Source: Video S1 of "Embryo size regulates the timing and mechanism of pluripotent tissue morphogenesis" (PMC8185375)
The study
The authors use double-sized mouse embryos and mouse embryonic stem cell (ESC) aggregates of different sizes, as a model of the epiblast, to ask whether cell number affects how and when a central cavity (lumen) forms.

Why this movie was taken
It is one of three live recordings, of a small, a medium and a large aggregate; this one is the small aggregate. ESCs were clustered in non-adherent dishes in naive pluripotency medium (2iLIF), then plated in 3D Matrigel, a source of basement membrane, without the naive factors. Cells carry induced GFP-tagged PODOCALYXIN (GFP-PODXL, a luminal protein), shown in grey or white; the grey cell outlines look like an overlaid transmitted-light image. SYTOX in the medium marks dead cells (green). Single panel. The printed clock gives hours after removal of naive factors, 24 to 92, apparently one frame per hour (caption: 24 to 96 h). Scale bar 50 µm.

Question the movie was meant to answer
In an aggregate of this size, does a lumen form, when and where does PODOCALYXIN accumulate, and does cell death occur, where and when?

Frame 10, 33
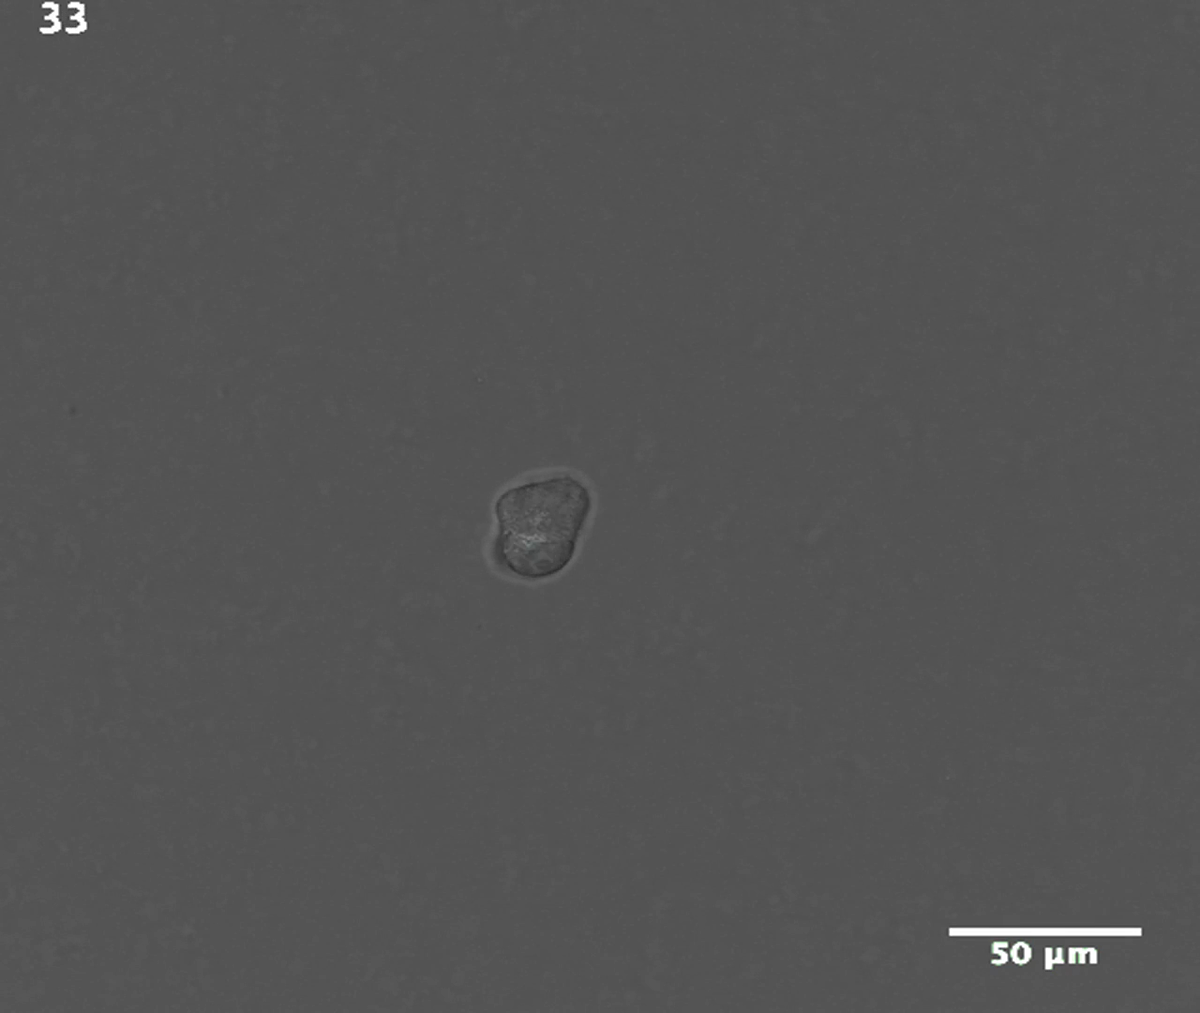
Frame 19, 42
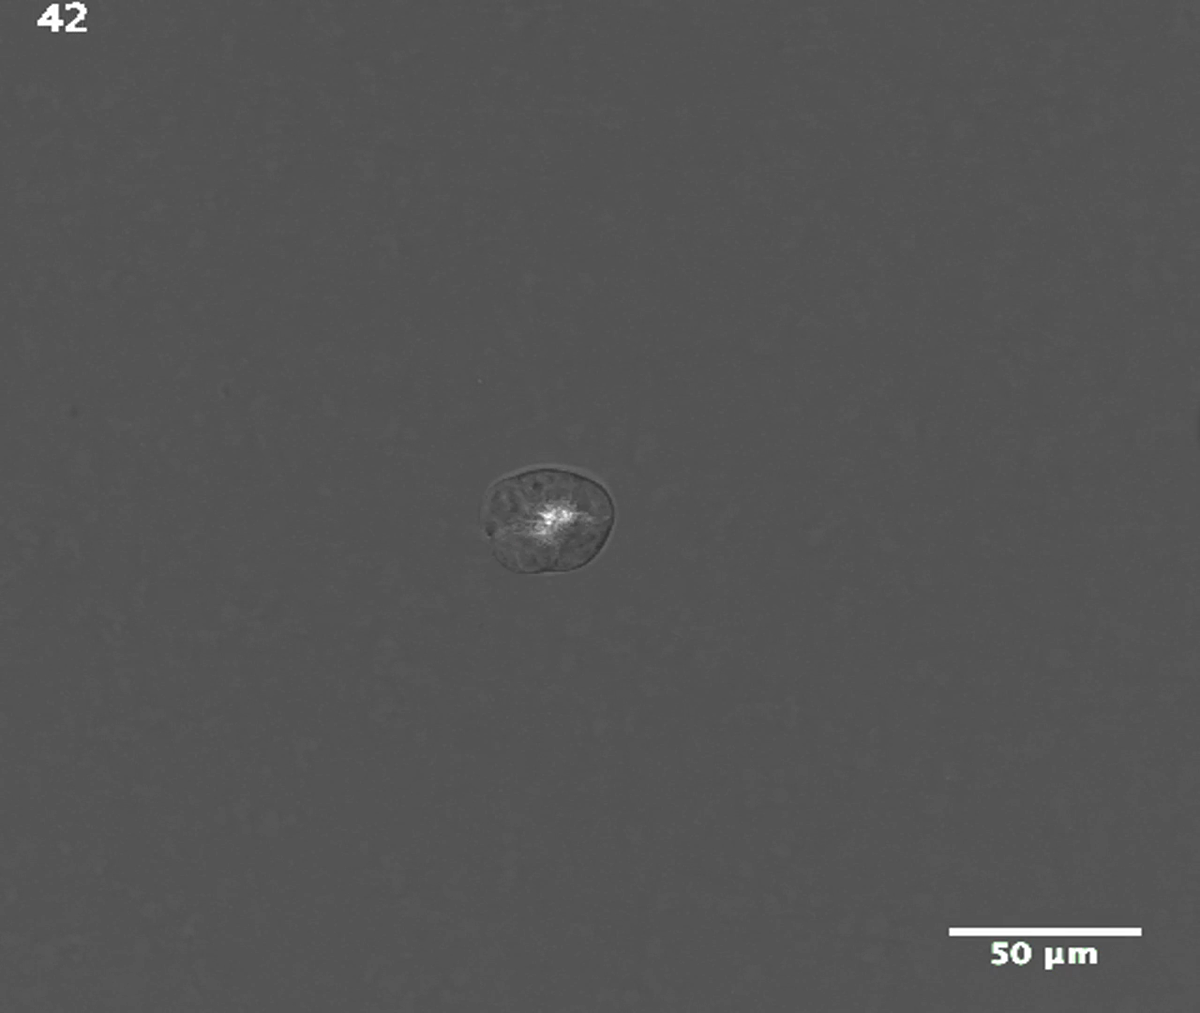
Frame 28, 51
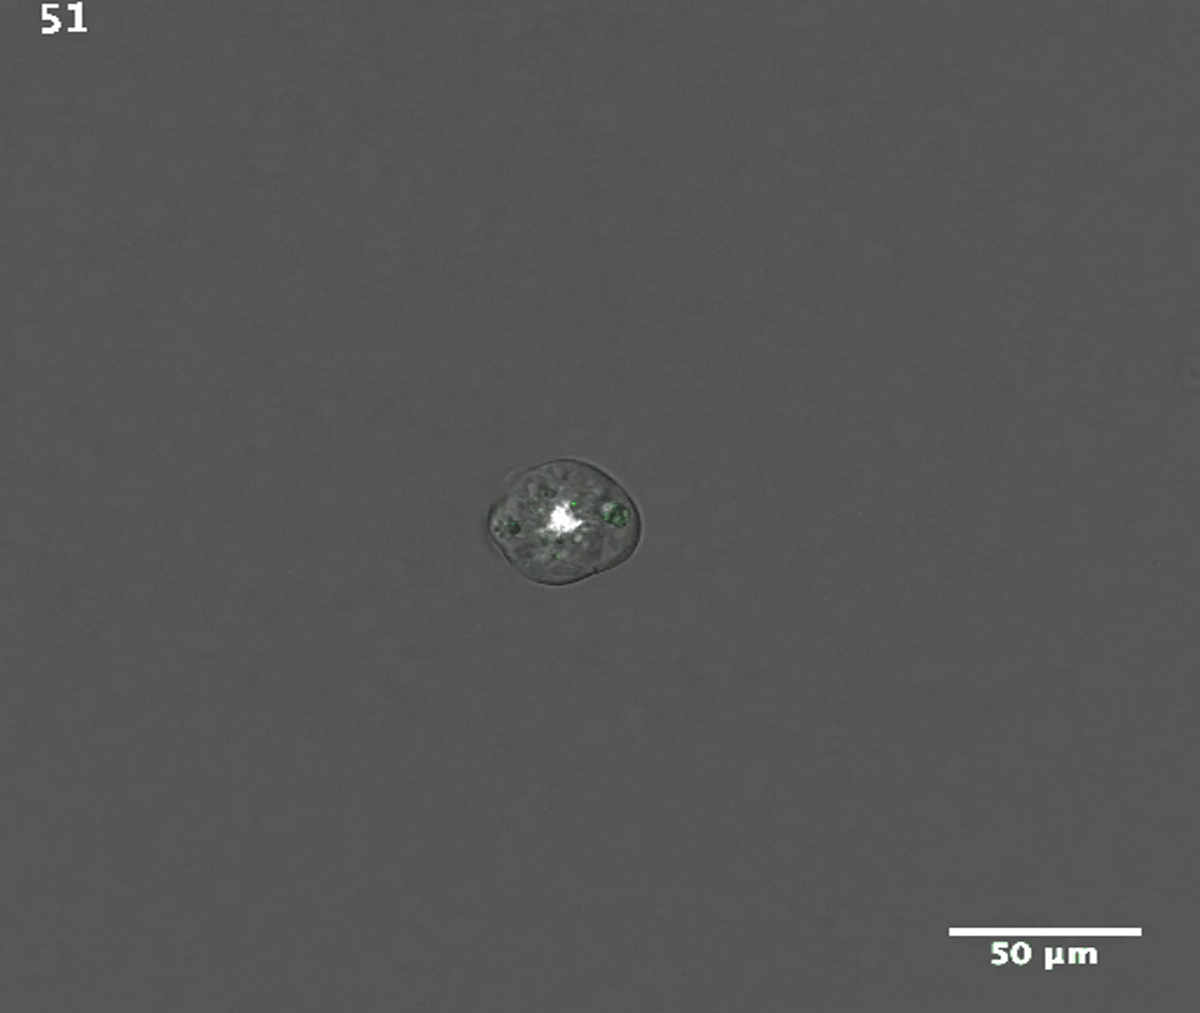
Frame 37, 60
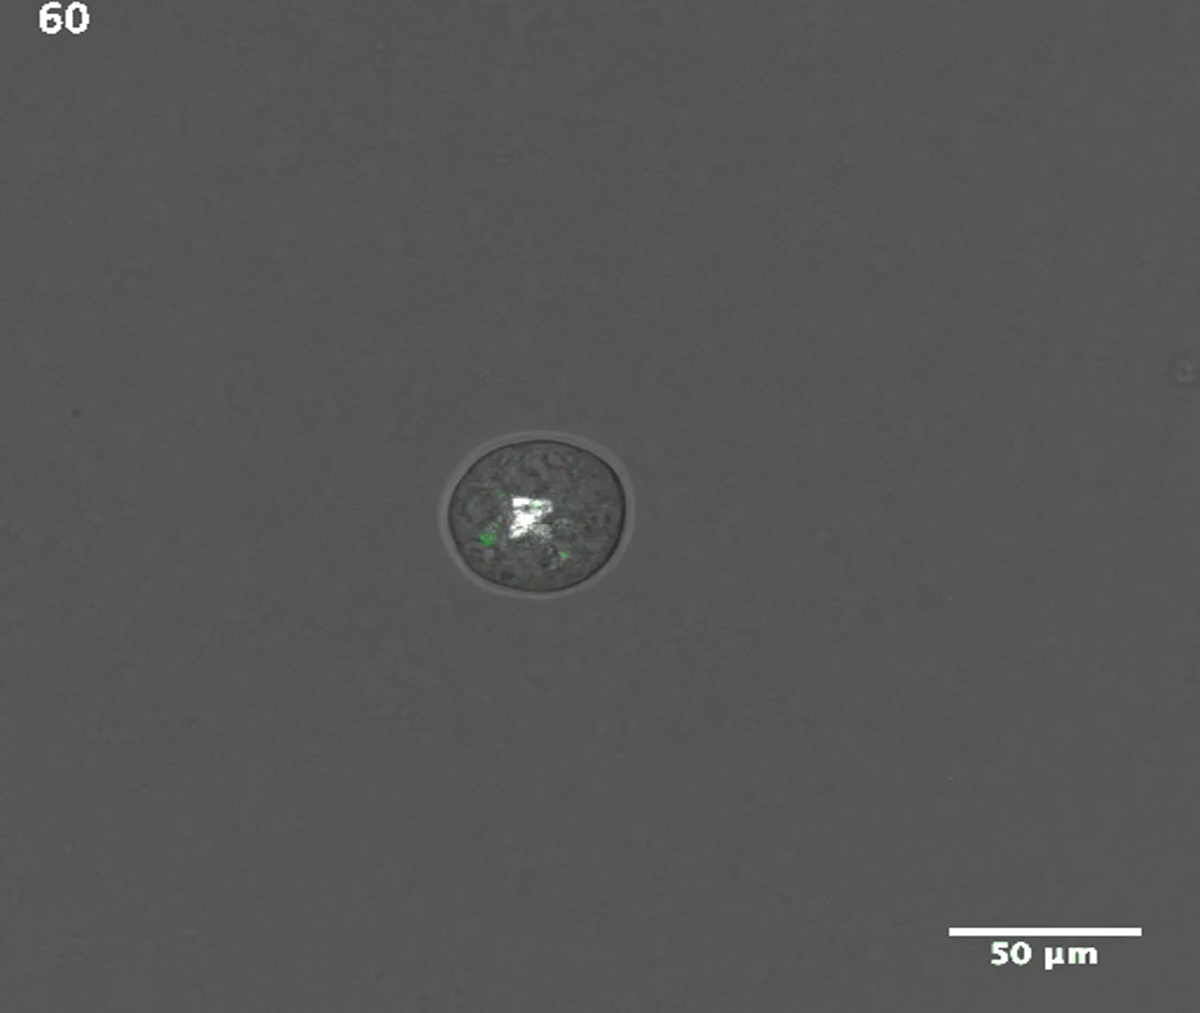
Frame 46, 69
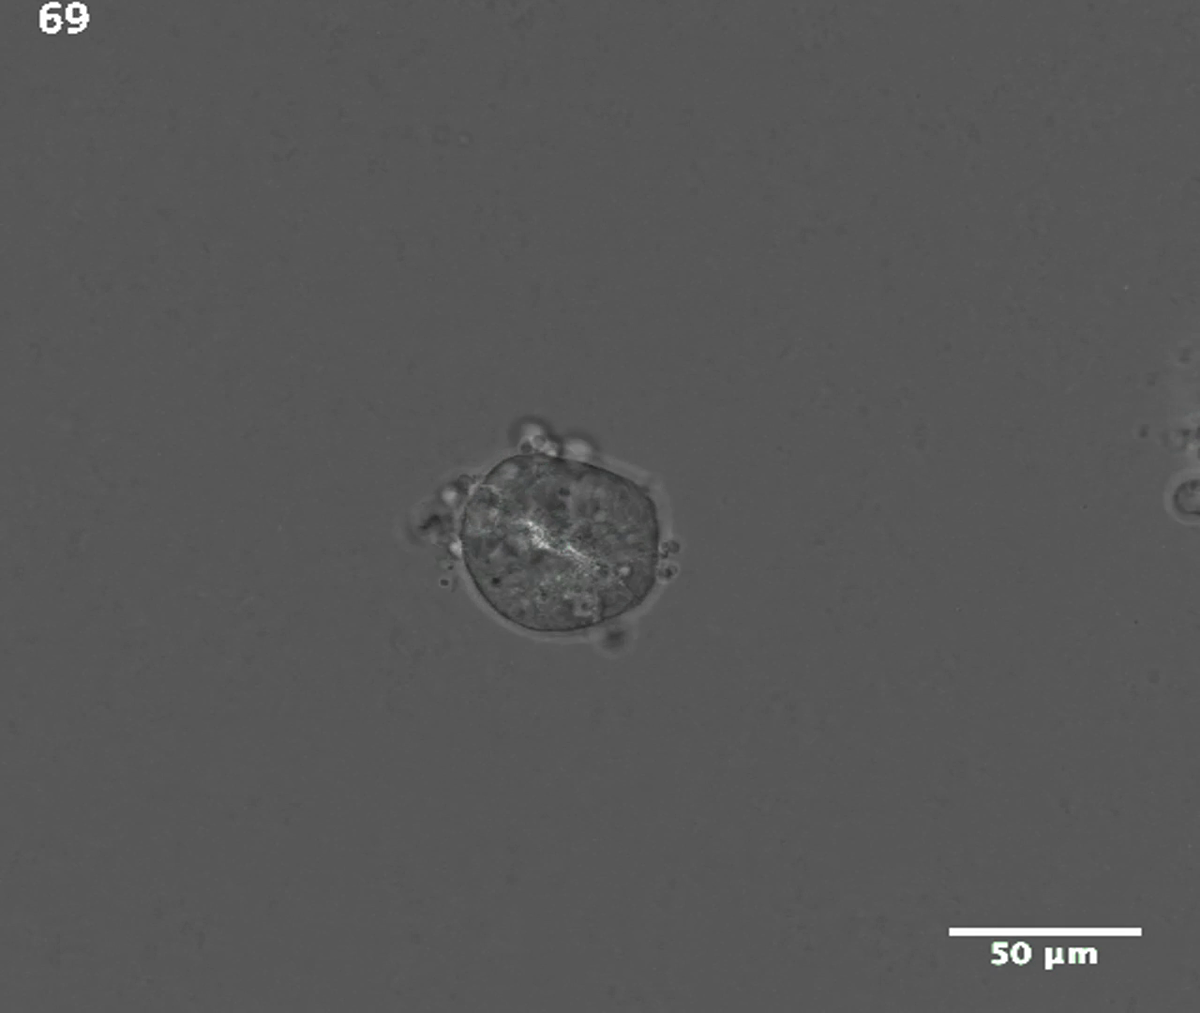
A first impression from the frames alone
Recurrent loss and return of the central PODXL site, roughly every ten hours, possibly near-synchronous division rounds. Seen: central GFP-PODXL is weak at 30-33 h, nearly gone at 45 h, gone at 55 h, weak and dispersed at 65-67 h, and scattered again at 84-88 h. Between these it returns to one central site. The aggregate is lobed at 29-33 h, notched at 55 h and bulging at 66 h. Known: mouse ESC cycles are on the order of half a day, and mitotic rounding can remodel apical membrane. Inference: descendants of about four founder cells may divide almost in step, so the whole apical site is taken apart and rebuilt in place. The centre would then carry a memory of its position through division. Against this: no division is resolved, the spacing rests on a few events, the 84-88 h loss is long and lies in a shifted plane, and rotation or defocus would also hide a small site.

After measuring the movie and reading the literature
Podocalyxin "cycles": misordered frames, unexplained dips, no rhythm
In one small stem-cell ball the bright central spot really is missing in a few hourly frames, but its last "return" comes from four frames put in the wrong place in the movie, and neither a ten-hour rhythm nor synchronous cell division is shown.

The cause of the dips cannot be settled here: raw stacks, a nuclear marker and a second small aggregate are all missing. What can be settled is which parts of the proposed cycle are in the data.

The final loss and return is not in true time order. Four of 69 frames, stamped 89-92 h, belong between those stamped 72 and 73. The decisive test ignores the aggregate. Background brightness ramps up after 72 h in all three movies; against the medium movie the small one correlates at 0.07-0.12 as stamped and 0.98-0.99 when reordered, in 6 of 6 background strips, and the large movie agrees in 6 of 6. Size, position and a shed sphere also run on across the first join, though some features are tied and the second join is less smooth. The "96hrs" small panel of Figure S3F matches frame 69, so it would show about 76 h. Fixed samples in Figure 3 support single lumens at 96 h independently.

The earlier dips are real in the pixels. Of 6 events (24, 30, 33, 45, 55, 65-66 h), 2 are one-frame losses between bright frames, at 45 and 55 h. The lost signal does not reappear in the surrounding annulus, and stacks were taken in 2.5 µm steps. I infer that the displayed section missed a small site, at about 60%. Several results cut against this: outline area and sharpness hold steady, the interior is no more reshuffled at the dips than at other times, some haze remains at 45 h, and the other movies show no shared focus jump. Brief real dismantling therefore remains possible, about 30%.

A rhythm is not established: 11 h, global p = 0.056, with regularity p from 0.05 to 0.09. Inferred volume doubling near 13 h is the best point for division rounds. But no division is resolved, there are more dips than rounds, and the paper's 4-cell-start aggregates gain only about 15 to 19 cells per plane between 48 and 72 h.

The single 65-67 h event is probably partly real remodelling before the lumen opens: cells bulge, the site thins, a ring appears by 72 h. Its cause is untested and focus may contribute.

Deep dips occur in 0 of 2 larger aggregates, where many sites could mask them. The nearest known work, podocalyxin delivery around a first MDCK division, does not describe recurring loss from a formed site. Verdict: dips seen, cause untested, last return an ordering error, synchronous division not supported.

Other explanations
(a) Near-synchronous division rounds, about 6%. For: volume inferred from outline area doubles every 13.4 h, with about 1.6-2.2-fold growth between dips; 9-12 h band p = 0.009. Against: 0 divisions resolved in 69 frames; 6 dip events, not one per round; rhythm not significant globally; the paper's 4-cell-start aggregates rise only from about 15 to about 19 cells between 48 and 72 h (Figure S1O-P; single-plane counts, so they understate 3D growth).
(b) Brief real dismantling without synchrony (a few mitoses, rearrangement), about 30% for 45 and 55 h and likelier for 29-34 h and 65-67 h, where the shape changes too. Hourly sampling cannot exclude it.
(c) Bleaching or exposure: rejected at 45 and 55 h, since signal returns in one hour on steady background (84 and 86).
(d) Stage-wide defocus: not found at 45 or 55 h.
(e) Frames 66-69 as a change of plane or restage: about 3%, since background brightness, independent of the aggregate, also fits only the reordered sequence.

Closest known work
Nearest: PMC4822036 (opened). GFP-PODXL live in MDCK cysts: on the plasma membrane at first metaphase, internalised at telophase, then delivered to the central site 1-10 h after anaphase onset. Same protein and a division link; differs in being the first division, not loss from a formed rosette. PMC9753465 (opened): mouse ESC in Matrigel place the apical site through E-cadherin independently of division. PMC3991392 (opened): rosette then lumen with PODXL in epiblast and ES spheres. PMC12238380 (opened): lumen number against cell cycle in an epiblast model; nucleation at a rosette of about 10 cells. PMC7594744 (opened): sister ES cells exit naive pluripotency together; not whole-aggregate synchrony. No periodic loss in passages read in any of them. Left as new biology: nothing shown; only an untested possibility of brief loss from a formed site in one aggregate.

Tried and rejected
Dip frames 7, 10, 22 and 32 as misplaced frames: no, their nearest frames are temporal neighbours. Extra texture change at the dips as evidence of turning: not found, correlations are low everywhere after 40 h. Shared focus jump at the dips: not found at 45 or 55 h. Noise level as a second clock: inconclusive, its control between the other two movies is negative. First periodogram failed, redone. Centre and annulus means include transmitted-light brightness, so small differences are not used.

